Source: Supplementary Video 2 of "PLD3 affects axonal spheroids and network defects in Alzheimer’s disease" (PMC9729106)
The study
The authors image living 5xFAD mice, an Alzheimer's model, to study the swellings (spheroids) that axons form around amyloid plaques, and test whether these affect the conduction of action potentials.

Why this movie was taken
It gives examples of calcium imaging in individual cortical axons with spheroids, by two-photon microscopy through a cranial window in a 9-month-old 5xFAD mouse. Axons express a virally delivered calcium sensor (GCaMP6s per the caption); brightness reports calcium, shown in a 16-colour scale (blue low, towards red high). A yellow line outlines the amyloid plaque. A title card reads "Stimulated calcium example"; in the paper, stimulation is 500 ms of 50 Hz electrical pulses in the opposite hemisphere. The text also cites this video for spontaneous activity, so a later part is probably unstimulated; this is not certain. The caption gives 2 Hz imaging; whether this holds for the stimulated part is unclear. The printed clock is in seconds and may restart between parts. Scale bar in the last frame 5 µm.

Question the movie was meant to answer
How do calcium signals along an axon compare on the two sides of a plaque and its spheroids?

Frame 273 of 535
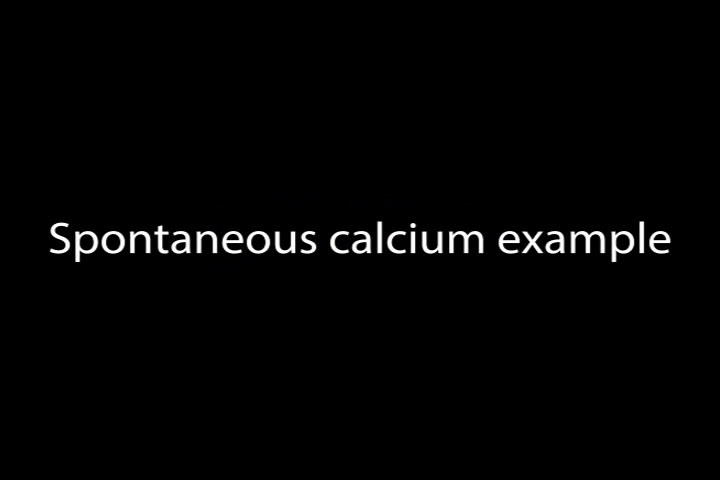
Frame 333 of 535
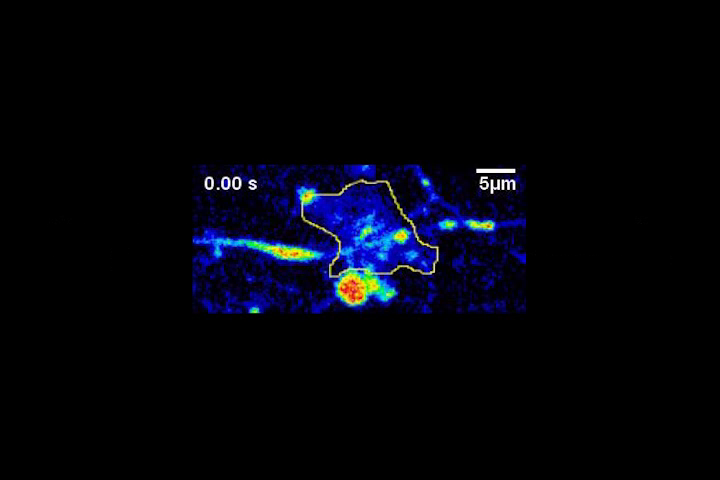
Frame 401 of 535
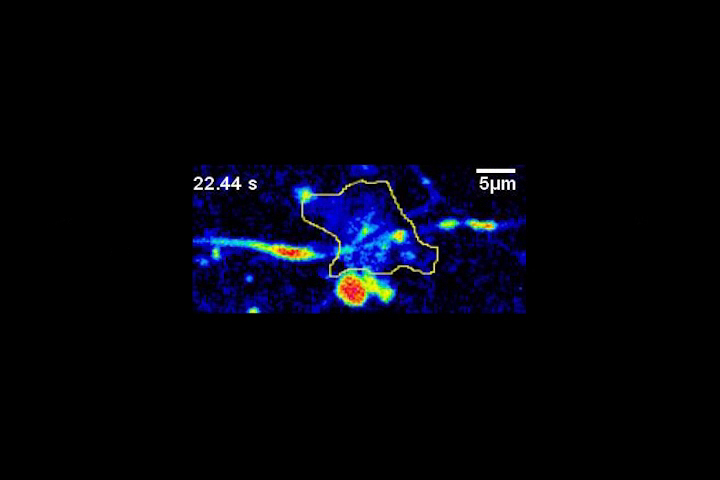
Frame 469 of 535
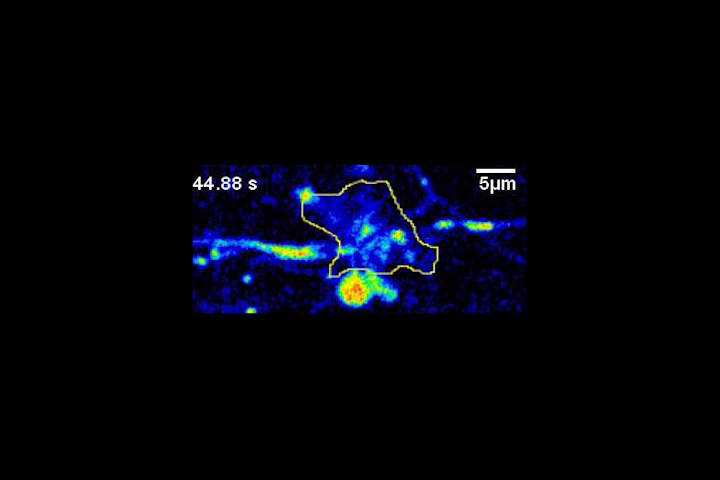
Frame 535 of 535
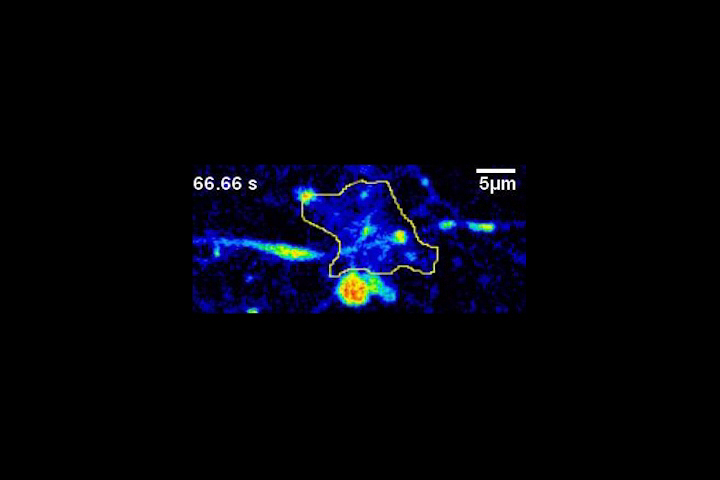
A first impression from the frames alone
One spheroid lobe surges in calcium without a matching rise along its axon. Seen: at about 19.5 s the outer lobe jumps to the top of the scale, is still as bright as the round spheroid at 21.1 s (frame 397) and has largely faded by 22.4 s. At 16.2 s and 26.1 s it is the dimmest part of the cluster. During the larger burst (frame 504, 56.4 s) the order reverses: the round spheroid is at the top of the scale and this lobe is only intermediate. The lobe's calcium is therefore not a scaled copy of the axon's. Inference: a narrow neck may isolate the lobe, so that local entry through a leaky membrane or release from endolysosomes or ER, perhaps triggered by the burst at 17.8 s, raises calcium only there. A swelling would then be several semi-independent calcium compartments, and whole-spheroid calcium would overstate spiking. The lobe may instead belong to another axon, although it joins both later bursts.

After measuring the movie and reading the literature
One spheroid lobe flares with calcium alone
Once in 67 seconds, in one living Alzheimer's-model mouse, a small lobe of a swelling beside an amyloid plaque flared with calcium for about three seconds while the neighbouring lobes and the visible axon did not rise, although the same lobe lit up in both of that axon's large bursts.

This is one event in one lobe of one spheroid, and the test that would settle its origin, tracing the lobe to its axon, cannot be run on this file. What can be measured supports the first reader's observation and only part of the interpretation.

In the spontaneous clip an axon crosses the plaque. During bursts a stalk is seen leading down to a round spheroid, a middle lobe and an outer lobe about 2 µm wide. At 19.5 s the outer lobe rises from 6.3 to 13.2 on the 15-level colour scale within one acquired image, and it is near baseline by 24 s. It is one of three events detected in the lobe. The other two are shared with all six axon or spheroid regions, none of which shows an event at 19.5 s. The middle lobe changes by +0.05, and the axon on both sides falls slightly. Movement and repeated frames do not explain it.

The lobe does follow the axon in 2 of 2 large bursts. Empty spots at the same distance from the brighter lobes stay dark, so this is not spill, and 5 of 5 off-axon spots ignore the bursts. The reader's contrast with frame 504 is overstated: that frame is 2.3 s past the burst peak, when the lobe was also bright. The solo peak is only modestly above the burst peak, 13.9 against 12.4, with clipping.

I commit, at about 55%, to a local calcium rise in a lobe of this axon. Footprints of event and burst are centred about 0.2 µm apart. Missing spread to the next lobe suggests a neck, strong clearance or separate cytoplasm, which is inference from general diffusion estimates. The chief rival, about 33%, is a second labelled axon. Three measurements do not help my reading: the pixel patterns of event and burst match weakly; in quiet periods the lobe has no link to the axon beyond the middle lobe; and the decay equals that of ordinary bursts. The source of calcium, and any role of the 17.8 s burst, are untested.

The stimulated clip shows no clear lobe-only event but is partly saturated; the neuron movie cannot test it.

The paper compares only the two sides of a spheroid (Extended Data Fig 3); its other calcium figures do not show lobes. The nearest known result is store-driven transients in single cultured boutons. What remains new is one in vivo candidate in a plaque-side spheroid lobe: a new case of a known kind, worth checking in the raw data.

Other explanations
1) Second labelled axon, about 33%: a bouton overlapping in depth, or the lobe belongs to another axon that fired with this one in 2 of 2 large bursts. For: fast rise and ordinary sensor decay fit a spike burst; absence of spread is then trivial; weak pixel-pattern match and no residual quiet link to the axon. Against: needs overlap within about 0.2 µm or co-firing that 0 of 5 off-axon spots show. No private fibre was seen; the one candidate, a cone above the lobe, brightens in the event (1.7 to 4.8) and also in the 54 s burst (1.3 to 3.7). A fibre running in depth would not be visible.
2) Electrical event confined to the lobe or neck (local spike, plateau, receptor input), about 9%: fits the shape, needs voltage imaging.
3) Focus, movement or display artefact, about 2%: no shift, neighbours steady, decay over several unique images.
4) Spread of the 17.8 s burst into the lobe, under 1%: the mid lobe, which lies between, does not rise with or just before the step.

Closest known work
Nearest: PMC10842353 (opened, passages): cultured hippocampal boutons show spontaneous presynaptic calcium transients with spiking blocked, attributed to ryanodine-sensitive stores. Same: calcium event in one presynaptic swelling without spikes. Differs: in vitro, healthy boutons. Left as new: one in vivo candidate in a lobe of a plaque-associated spheroid, with the adjoining lobe unaffected.
PMC12103342 (opened, passages): raised resting calcium in 5xFAD dystrophic neurites in live slices, attributed to putative membrane damage; steady-state, no lobe transients in the passages read.
PMC9729106 (opened): same movie; decorrelation between axon sides only.
PMC7508847 (opened, passages): calcium builds up in injury-induced spheroids in culture over tens of minutes; other cause and time scale.
PMC5686812 (abstract opening only): dendritic and spine calcium in APP/PS1 mice; not spheroids.

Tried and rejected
Focus or movement. Repeated frames (135 unique images). Spill from brighter lobes as the source of the lobe's burst signal: excluded by empty control spots. A private fibre: only the cone, which also responds to the burst. Spread to neighbours: none beyond blur. More lobe-only events: none detected. The residual scan's other hits are glitch times and places that fit poorly in the two bursts. Inconclusive or unfavourable: pixel-pattern matching, quiet-period partial correlation and the brightness-maximum test. A check had misplaced regions and was replaced by a check.

